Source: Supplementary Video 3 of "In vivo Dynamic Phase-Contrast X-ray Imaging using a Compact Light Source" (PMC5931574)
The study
The authors use propagation-based phase-contrast X-ray imaging at a laboratory-sized synchrotron source (25 keV) to film respiratory processes in mice: lung motion, liquid delivery to the nose, and mucociliary transport, in which beating cilia act on the airway surface.

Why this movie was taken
It is the mucociliary transport test. A recently deceased C57BL/6 mouse, held head-high, is seen from the side. Glass beads (78 µm diameter), standing in for inhaled debris, were delivered into the trachea before imaging with a dry powder insufflator, through a cannula that is in view. The image is greyscale X-ray; beads are small dark objects. Blue dots are added by the analysis software, which marks dark objects of bead size inside a mask over the trachea. Frames were registered to the first one to correct for shifts. Single panel; 500 ms exposures at 1.15 frames per second; no clock or scale bar, and the playback interval is not stated.

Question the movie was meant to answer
Do the beads in the trachea change position over time, and if so, in which direction and how fast?

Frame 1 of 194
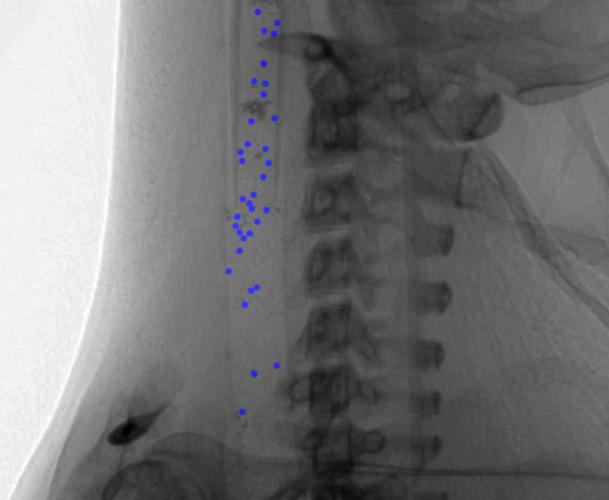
The system is the mucociliary escalator of a mouse trachea, the pale air-filled tube running down the neck in front of the cervical vertebrae. From other work, its lining mixes multiciliated cells with secretory club cells, over basal cells that renew both. Dynein motors burn ATP to beat the cilia roughly ten or more times a second in a thin watery layer, and their coordinated strokes carry mucus and trapped debris toward the larynx to be swallowed. Cilia need no nerve or breath to beat and can outlast the animal for hours, so a recently dead mouse allows transport to be tested without breathing or coughing. Because the head is high, mouthward movement would be against gravity.

Neither cilia nor mucus is resolved here; the beads must report on them. They lie scattered along the airway, densest around what looks like the cannula's lower end, with a few farther toward the chest and an unmarked clump higher up. That pattern probably records how the powder landed. Beads overlying the cannula may sit inside it, out of reach of cilia, so those below its tip are the better test. One frame cannot show whether any bead is moving, and the marked count is only what the software detects.

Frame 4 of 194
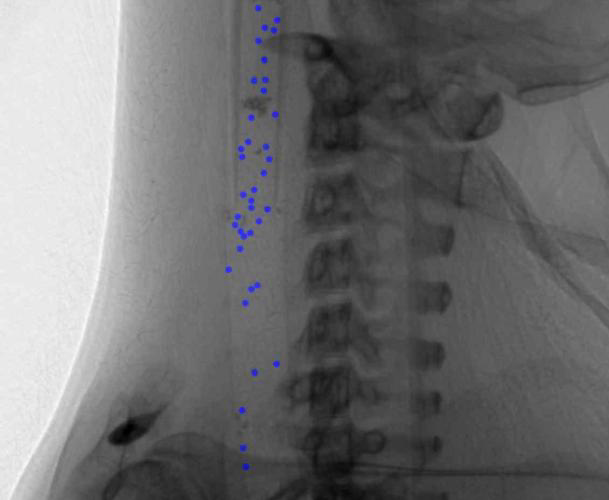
Beads throughout the trachea have started moving toward the mouth, slightly but in step from frame to frame, while the vertebrae hold their place. This is the direction cilia should push them, but the pattern points to more than one cause. Most beads overlying the cannula, and the unmarked clump among them, advance by about half a marker's width while largely keeping their spacing. Beads below the cannula tip advance roughly half as far.

Independent mucus transport would probably scatter bead speeds more. The shared upper shift could come from powder stuck to something that is itself moving, or from one coherent layer of mucus or liquid. A slipping cannula is unlikely to be that carrier, because its tip and the particles at its rim stay in place. The slower lower beads could be riding on mucus driven by still-beating cilia, or on a tracheal wall drawn along by relaxing tissue. Longer tracks and divergence between neighbours should separate these. The extra marks at both ends of the airway are probably new detections rather than arriving beads.

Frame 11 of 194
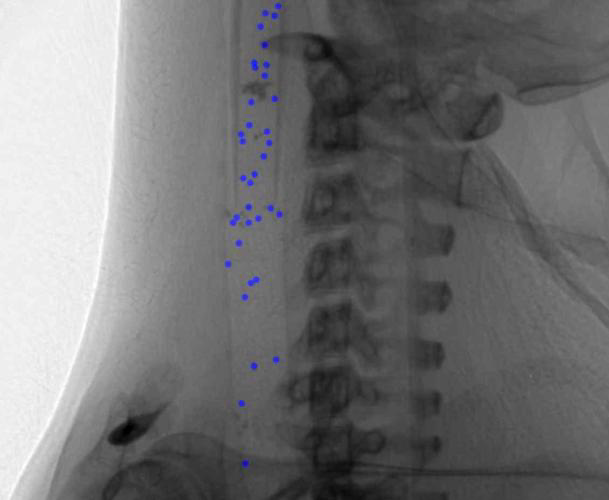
Transport toward the mouth speeds up, peaking around frame 9 and then easing, and beads now sort into three behaviours. Those overlying the cannula, with the unmarked clump, have moved together by more than two marker widths, almost unchanged in arrangement, at roughly twice their earlier pace per frame. The cannula tip does not rise with them, so they are not simply riding a sliding tube; a coherent layer of mucus or liquid is the likelier carrier. Most beads below the tip have advanced a little under one marker width, and several detections at the tip barely move, so a gap opens above them while beads below close in.

If those near-stationary marks are beads on the tracheal wall, the wall is not simply sliding as a whole, and the lower beads are probably moving over it, as mucus driven by surviving cilia would carry them. They could instead be a fixed structure or shifting detections in a crowd, so tissue drag remains possible. The deepest tracked bead lags at about half the speed of most lower beads, perhaps from patchy mucus or a local difference in tissue movement. A missing mark near it is probably a detection lapse.

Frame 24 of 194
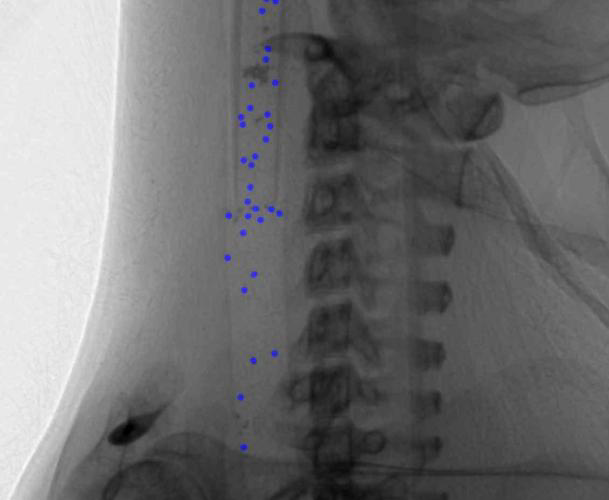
Transport toward the mouth persists at a slower pace, and one bead now gives better evidence for flow over the tracheal lining. Just below the cannula tip, it rises about one and a half marker widths while veering slightly toward the spine, whereas most deeper beads rise about one. Uniform wall drag would not easily produce this divergence. Mucus propelled by surviving cilia could, though flow around the cannula or local tissue distortion might also bend its path.

Beads overlying the cannula and the unmarked clump climb about two and a half marker widths, still nearly in formation. The cannula tip again stays where it was, so a coherent sheet of mucus or liquid carrying them remains the better explanation. Several marks at the tip stay put, probably particles held at its rim or wall. The deepest mark's jump is probably a switch to another object, since it then stays still while a faint speck goes on climbing below it, so it shows no acceleration.

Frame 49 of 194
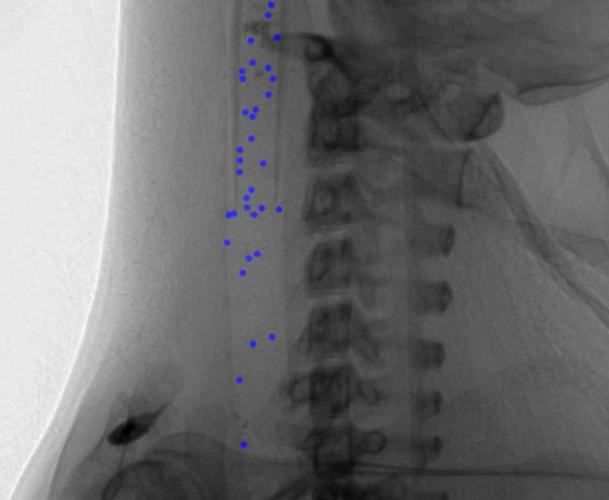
The airway surface keeps carrying beads toward the mouth, and beads now pass from a slow zone into a fast one. Below the cannula tip, most advance about two and a half marker widths at nearly the same speed, as a connected mucus layer driven by surviving cilia could do. Near the tip they join a crowd; then several leave it and rise at the speed of the clump and the beads above, which climb about seven widths in formation.

The advance is not even. Between frames 43 and 45 both zones lurch mouthward at roughly two to two and a half times their usual step, then settle back, while the vertebrae stay still. A shared surge in flow or a few unrecorded exposures would look the same; either way, the two zones share one clock or one drive.

The tip itself stays put, with particles still held at its edges. Rising beads all remain between the cannula walls in this projection, so some are probably inside it, where no cilia reach. Mucus or liquid fed into a narrower passage could speed up there, but pressure or capillary flow might contribute.

The deepest mark and unmarked specks beside it hardly move, perhaps stuck or on poorly clearing lining. That argues against the whole wall sliding, though local tissue movement remains possible.

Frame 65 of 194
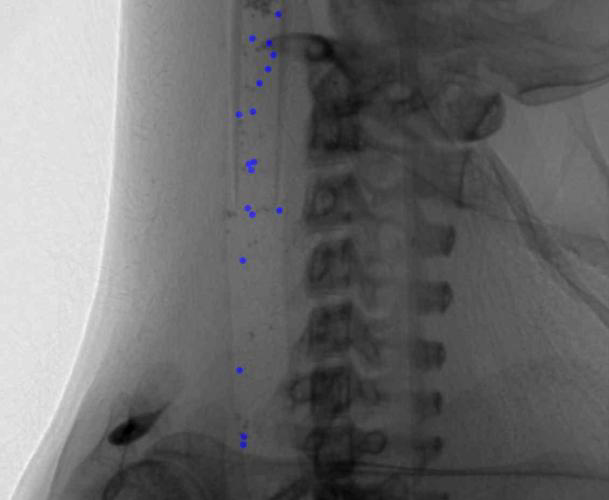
Mouthward transport continues, but the layer below the cannula tip is no longer moving at one speed. Beads approaching the tip, including one along the front tracheal wall, rise almost two marker widths, while those deeper rise about one and a third, so the spacing lengthens. Mucus pushed by surviving cilia could stretch this way if ciliary drive varies along the trachea; suction or narrowing at the cannula could also draw the nearest mucus faster.

Beads overlying the cannula still outpace them, rising nearly four widths while the clump begins to leave the view. Its passage shows net export from this segment, although how much the cilia drive inside the cannula outline remains unclear. Several rim particles stay put.

A second mark emerges just above the stationary deepest one, possibly a slow bead separating from a stuck one. Many marks vanish late, but specks persist along their expected paths, so this is lost detection, not sudden clearance.

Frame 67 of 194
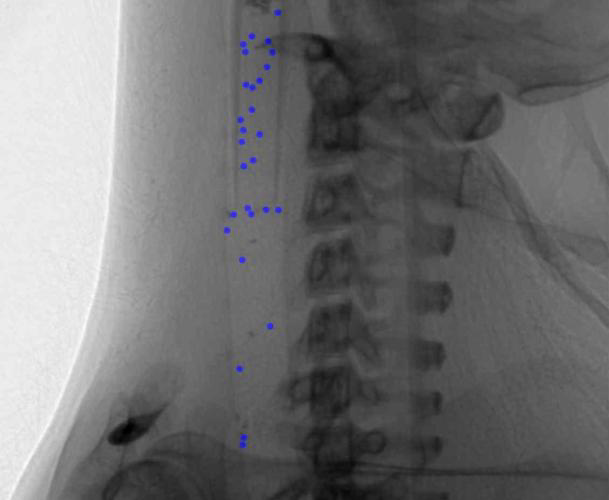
Mouthward transport continues with no visible change in pattern. Over these two frames, beads overlying the cannula advance about a third of a marker width, while several deeper ones move less, near the limit of what this short interval can show. The pair at the chest end and the particles at the tip stay essentially put, and the clump slips a little further out of view. Nothing suggests that ciliary drive has surged or failed, so surviving cilia are probably still pushing the mucus below the tip steadily; what moves beads inside the cannula outline remains unsettled.

The many marks that reappear together along the airway do not represent a fresh supply of beads. They arise at scattered sites in a single frame, including over specks already visible, too abruptly for arrival by such slow transport. This supports the earlier reading that their disappearance was lost detection rather than clearance.

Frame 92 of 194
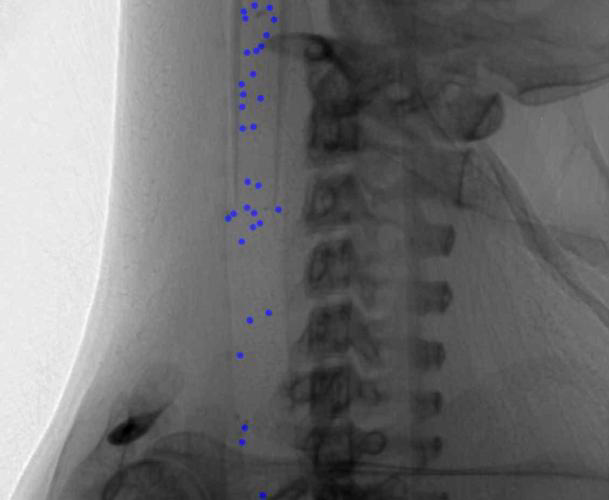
The airway lining still carries beads toward the mouth, and the speed change at the cannula tip is now plain. Two beads emerge from the crowd there and promptly match the beads above, which climb about five marker widths in formation; those well below the tip rise about two. The cannula bore spans roughly two-thirds of the trachea's width, so narrowing alone would probably not speed a film of constant thickness this much. Film thinning, a flow that fills the bore, suction or pressure could add to any ciliary drive arriving from below.

At the chest end, the upper bead of the pair climbs one and a half widths while the lower barely moves, supporting a mobile bead leaving a stuck one.

Both zones cover about a quarter less ground than over the equal stretch from frame 24 to 49, although part of that difference is the brief lurch in the earlier stretch. Cilia may be tiring as ATP runs down, or mucus drying, but the decline is small and uneven, with another shared quickening around frames 80 to 84. The clump has left the view. The new mark below the pair lies over dense anatomy; it could be a false detection or a bead arriving from deeper in the airway.

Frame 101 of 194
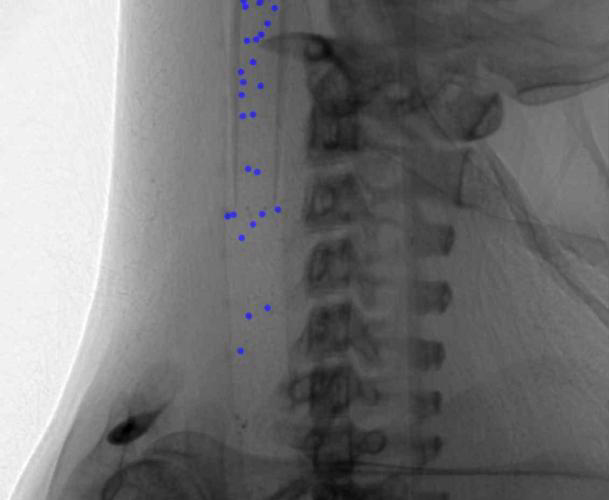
The mucus layer still delivers beads mouthward with no clear further slowing. Beads overlying the cannula rise almost two marker widths in formation, and those well below its tip rise two-thirds to three-quarters of one, close to their previous average rates. That shows no abrupt failure of the drive, but both zones remain slower than between frames 49 and 65, so a gradual fading of cilia or of a passive flow is not excluded. The leading beads continue to leave this segment.

At the tip, one bead on the spine side climbs more than one width, while its two neighbours just below manage about half. The speed-up is therefore local: each bead probably gets drawn in as it reaches the opening, rather than the whole approaching layer stretching. Crowding or rim particles might hold its neighbours back.

At the chest end, the upper bead now barely advances, having drawn level with a speck that was stationary there before it arrived, which suggests intermittent grip by mucus or a poorly clearing patch. The lower mark disappears without leaving an obvious speck, so my stuck-bead reading is less secure. Two tip marks also vanish, but small specks remain there, favouring lost detection over clearance.

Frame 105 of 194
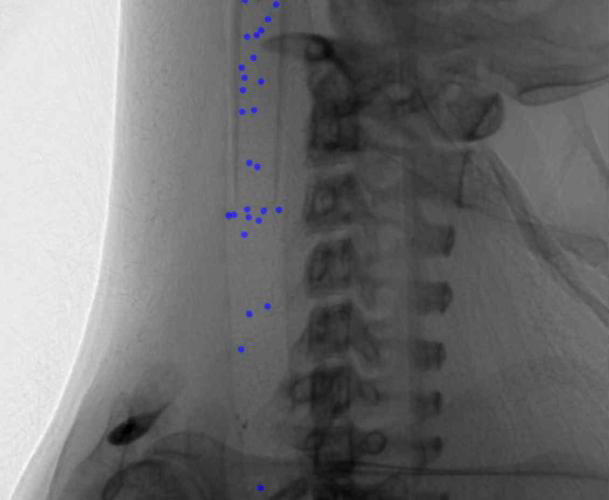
The tracheal lining keeps moving beads mouthward at close to its recent pace. Beads overlying the cannula climb about two-thirds of a marker width in formation, and at least one leaves the view. Those well below the tip rise only about a quarter of a width. So short a step shows no fatigue or surge in ciliary drive, but the speed difference across the tip persists.

At the tip, one bead stays put and then shifts abruptly toward the spine and slightly upward. A particle held by the rim or by sticky mucus could slip free this way, although the software may have switched to a neighbouring speck.

Two tip marks return over specks that were already there, so lost detection did explain their disappearance. A mark returns at the chest end over dense anatomy, about one width closer to the mouth than the mark there at frame 92. It is therefore probably a real bead coming up from deeper in the airway, although it hardly moves within this short interval. Unmarked specks just above it hold their place, perhaps beads on poorly clearing lining.

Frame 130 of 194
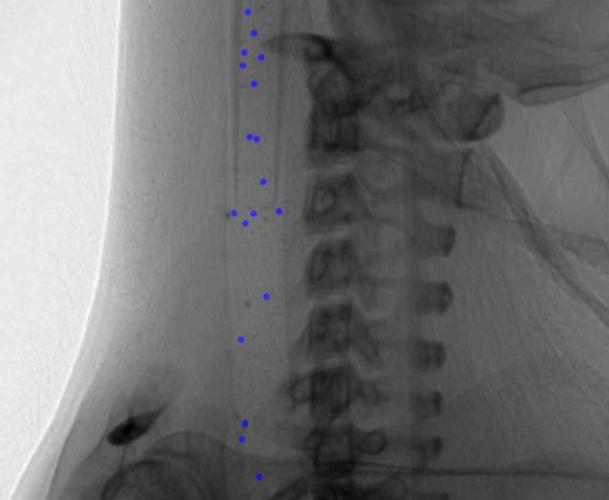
The mucus layer keeps moving mouthward, but more slowly. Beads overlying the cannula climb just under four marker widths in formation, and those well below its tip about one and a half, against five and two over the equal stretch from frame 67 to 92. Both zones slow in similar proportion, dip together near frame 108 and speed up together between about frames 113 and 120, as if they share one drive. Waning ATP in the cilia or drying mucus could explain the decline, and so could a fading passive flow, but uneven playback sampling could also shift both together.

At the tip, one bead leaves the crowd and joins the faster stream while the rim particles stay put, again showing a local speed-up. More leading beads leave the view.

The deepest mark rises steadily by about one and a half widths, confirming a real bead that is still being carried up from the deeper airway. Just above it, two specks, now marked, barely move, so clearance looks patchy, with beads perhaps stuck there.

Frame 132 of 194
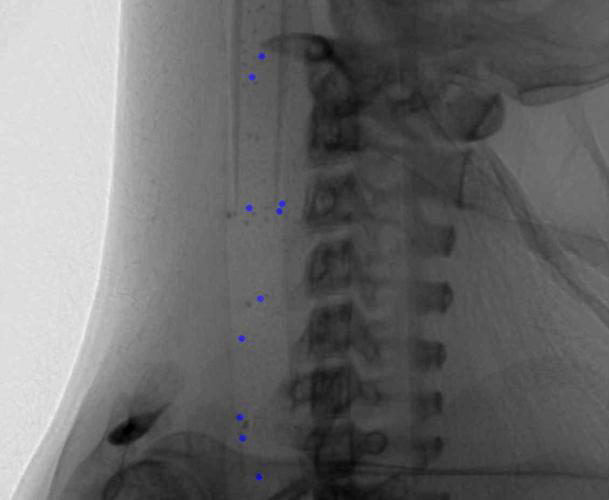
The mucus layer is still creeping toward the mouth, with no detectable change in pace or route. Beads overlying the cannula rise by roughly a quarter of a marker width, keeping their spacing, and a bead well below the tip rises slightly less, close to the limit of what so short a step can show. Particles at the cannula rim and the two lowest marked beads essentially hold their places. Surviving cilia are probably still supplying the drive below the tip, but this interval cannot show whether the slowing seen earlier continues.

The sudden loss of most marks is not clearance: in a slightly dimmer exposure, specks remain where many of the marked beads were, including the close pair inside the cannula outline. Likewise, the apparent sideways and downward jump of the bead midway down the trachea is not reversed flow. A speck persists at its old position, so the software has probably picked a neighbour. The upper mark at the chest end switches the same way.

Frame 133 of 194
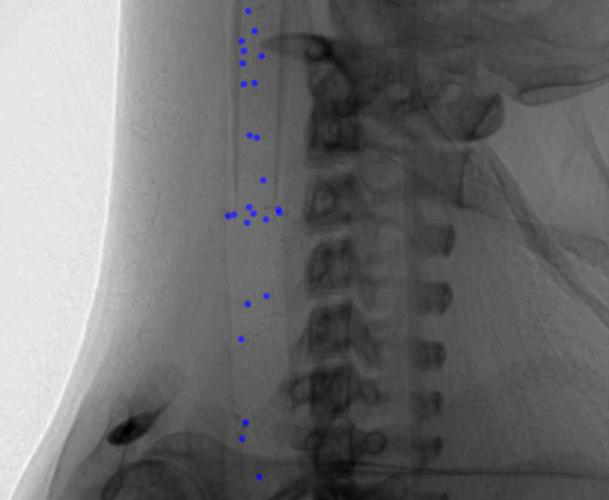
The mucus layer shows no clear change in its slow mouthward movement over this single step. The close pair inside the cannula outline shifts by only a fraction of a marker width, while beads below the tip and the two deepest marked beads hold almost still. That is too little to show whether ciliary drive is still declining, but it rules out a sudden surge, collapse or backflow.

Many marks return at once along the airway, mostly over specks visible a moment ago, including particles at the cannula rim. This confirms lost detection, not clearance followed by a new supply of beads. The midway mark and the upper chest-end mark also jump back to the specks they had left, supporting the earlier reading that the software had switched targets. The spine-side rim mark that appears to drop toward the chest is probably the same kind of switch, since no neighbouring bead moves with it.

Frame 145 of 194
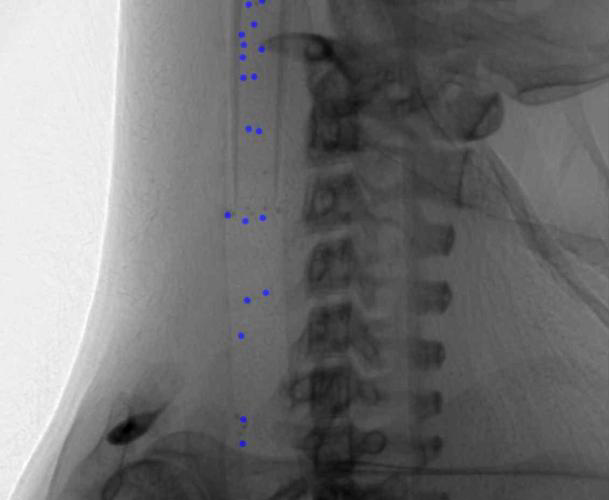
The shared mouthward drive is weakening further, though transport has not stopped. Beads overlying the cannula climb about one marker width in formation, and those well below the tip about half a width. Per frame, that is roughly half the average pace between frames 105 and 130 for the upper group, and about two-thirds of it for the lower. Much of the advance comes in the first half of the interval; both zones then creep, although the lower beads' steps are near the detection limit. Dwindling ATP in the dying epithelium or drying mucus would slow both zones, but uneven playback sampling could mimic it.

The rim particle at the front wall holds its place, while a bead just inside the tip drifts up and toward the front. At the chest end, one mark slips chestward by less than a width as those above and below it rise. This is probably detection shifting within a cluster of specks, not backflow, though local slippage is possible. The missing tip marks leave specks behind, so those beads have not cleared.

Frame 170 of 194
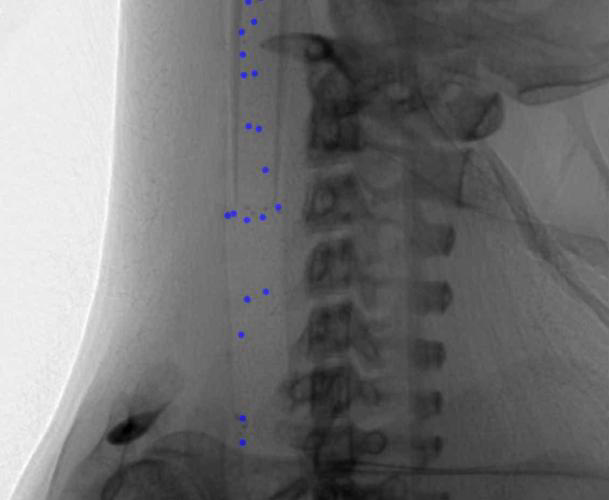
Mouthward transport has almost stalled. Beads overlying the cannula creep up by only about 0.4 of a marker width, still in formation, roughly a fifth of their previous pace per frame. Those below the tip rise by 0.1 to 0.2 of a width, too little to measure well. No bead clearly leaves the tip crowd, and particles at the front of the rim stay put.

The residual drift is still mouthward, so beads are not falling back under gravity; mucus probably holds them. Surviving cilia could be failing as ATP runs down or the carcass cools, or drying mucus could resist their strokes. Yet such a shared fading also suits a passive flow, such as pressure equalising or liquid settling around the cannula, so ciliary drive is less certain than my earlier notes implied. Uneven playback sampling also remains possible.

The new mark inside the cannula outline and those at the rim lie over specks already present, so they are detections, not arrivals.

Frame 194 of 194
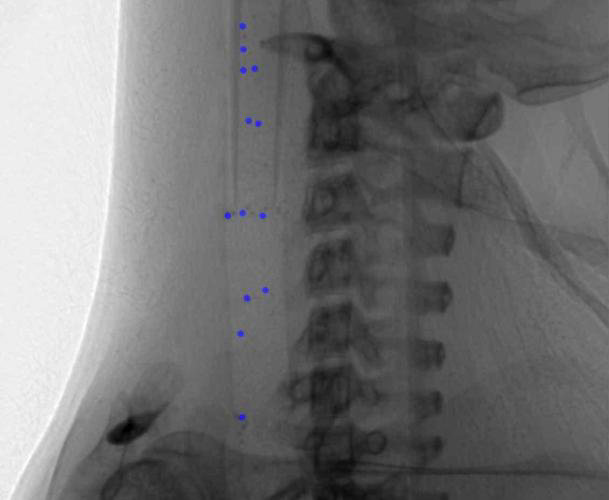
Mouthward transport lingers at a creep and has picked up slightly since the near-stall. Beads overlying the cannula climb 0.7 to 0.9 of a marker width in formation, roughly twice their rate between frames 145 and 170. Those on the airway lining below the tip rise only 0.1 to 0.2 of a width; averaged over neighbouring frames, they too seem to gain a little, though the change is near the measurement limit. The two zones therefore need not have separated: a single weak drive, ciliary or passive, could still move both. A small late recovery would not suit cilia that are simply running out of ATP, but capillary or pressure-driven flow, or uneven playback, could produce it.

One bead just below the tip rises about one width, fastest midway, and joins the crowd, while its spine-side neighbour hardly moves. Local suction or thinning mucus at the opening would fit. Most missing marks probably reflect lost detection. The movie establishes mouthward transport, but cannot by itself separate ciliary drive from passive flow.

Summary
In a living trachea, multiciliated cells beat in coordinated strokes that push mucus and trapped debris toward the larynx. Cilia can outlast the animal, so this dead mouse can test transport without breathing or coughing. Neither cilia nor mucus is resolved; beads report the movement.

Transport was mouthward from the first frames. Three isolated beads below the cannula tip rose about 4.5 marker widths (half a tracheal width) over frames 1–49 and 4.2 over 49–101. They then slowed, rising 1.8 over frames 101–132 and only 0.8 over 132–194. Beads within the cannula outline, some probably inside it, moved about 2.4–2.8 times farther in each stretch, and several left the view. Progress was uneven: both zones quickened together near frames 9, 43–45, 80 and 117. The cannula tip stayed in place, as did some particles at its rim and others near the chest. If each movie frame is one exposure, frames 49, 101, 132 and 194 fall near 42, 87, 114 and 168 s.

Surviving cilia that weaken, or mucus that dries, could explain this, but so could a passive flow that fades.

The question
Yes: most trackable beads change position, moving mouthward and against gravity. Frames 1, 49 and 101 show this clearly, most cleanly in the three isolated lower beads, while the vertebrae hold still.

Speed is only partly answered, because the movie has no scale or stated playback interval. Assuming one exposure per frame and a trachea about 1.5–2 mm wide, the lower beads averaged roughly 1.1–1.5 mm/min over frames 1–49 and the upper ones 3–4. By frames 132–194 both had fallen to about a seventh of that. These are rough estimates. For comparison, clearance on the ventral tracheal wall of freshly killed mice was about 3.3 mm/min with much smaller beads (PMC8959816).

Whether cilia drove the movement is not settled: there is no control with cilia stopped, and the cannula complicates the upper airway. In excised rat trachea, uncoated beads stayed put until liquid was added (PMC6662859), so bulk liquid deserves consideration here.

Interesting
First, the two zones slow together and also share their short surges and lulls, nearly frame by frame, at a speed ratio near 2.6. They may share one flow, ciliary or passive, although skipped exposures would mimic this. The cannula bore is roughly two-thirds of the trachea's width: a thin film squeezed onto it would speed up only about 1.5-fold, whereas a flow filling the passage would speed up a little over twofold, closer to what is seen. I am confident of the shared timing, less of its cause. Timestamped imaging with the cannula removed, the carcass warmed or cilia inhibited would test it.

Second, particles at the cannula tip and near the chest barely move while others travel past or away from them. The tip probably obstructs clearance; the chest-end site could be sticky mucus or a poorly ciliated patch. Only about 40% of cells in the mouse trachea are ciliated, and beads there travel in separate patches or streams (PMC8959816). I am moderately sure they are beads. Histology of that site and fresh beads delivered there would help.

Third, the spine-side bead of the lower trio drifts about 1.7 marker widths toward the front while the front bead keeps its line. Mucus paths may curve around the wall, as non-linear bead routes in mouse trachea suggest (PMC8959816), or tissue may distort. This is tentative, from one bead; two-angle imaging and maps of ciliary beat direction would test it.

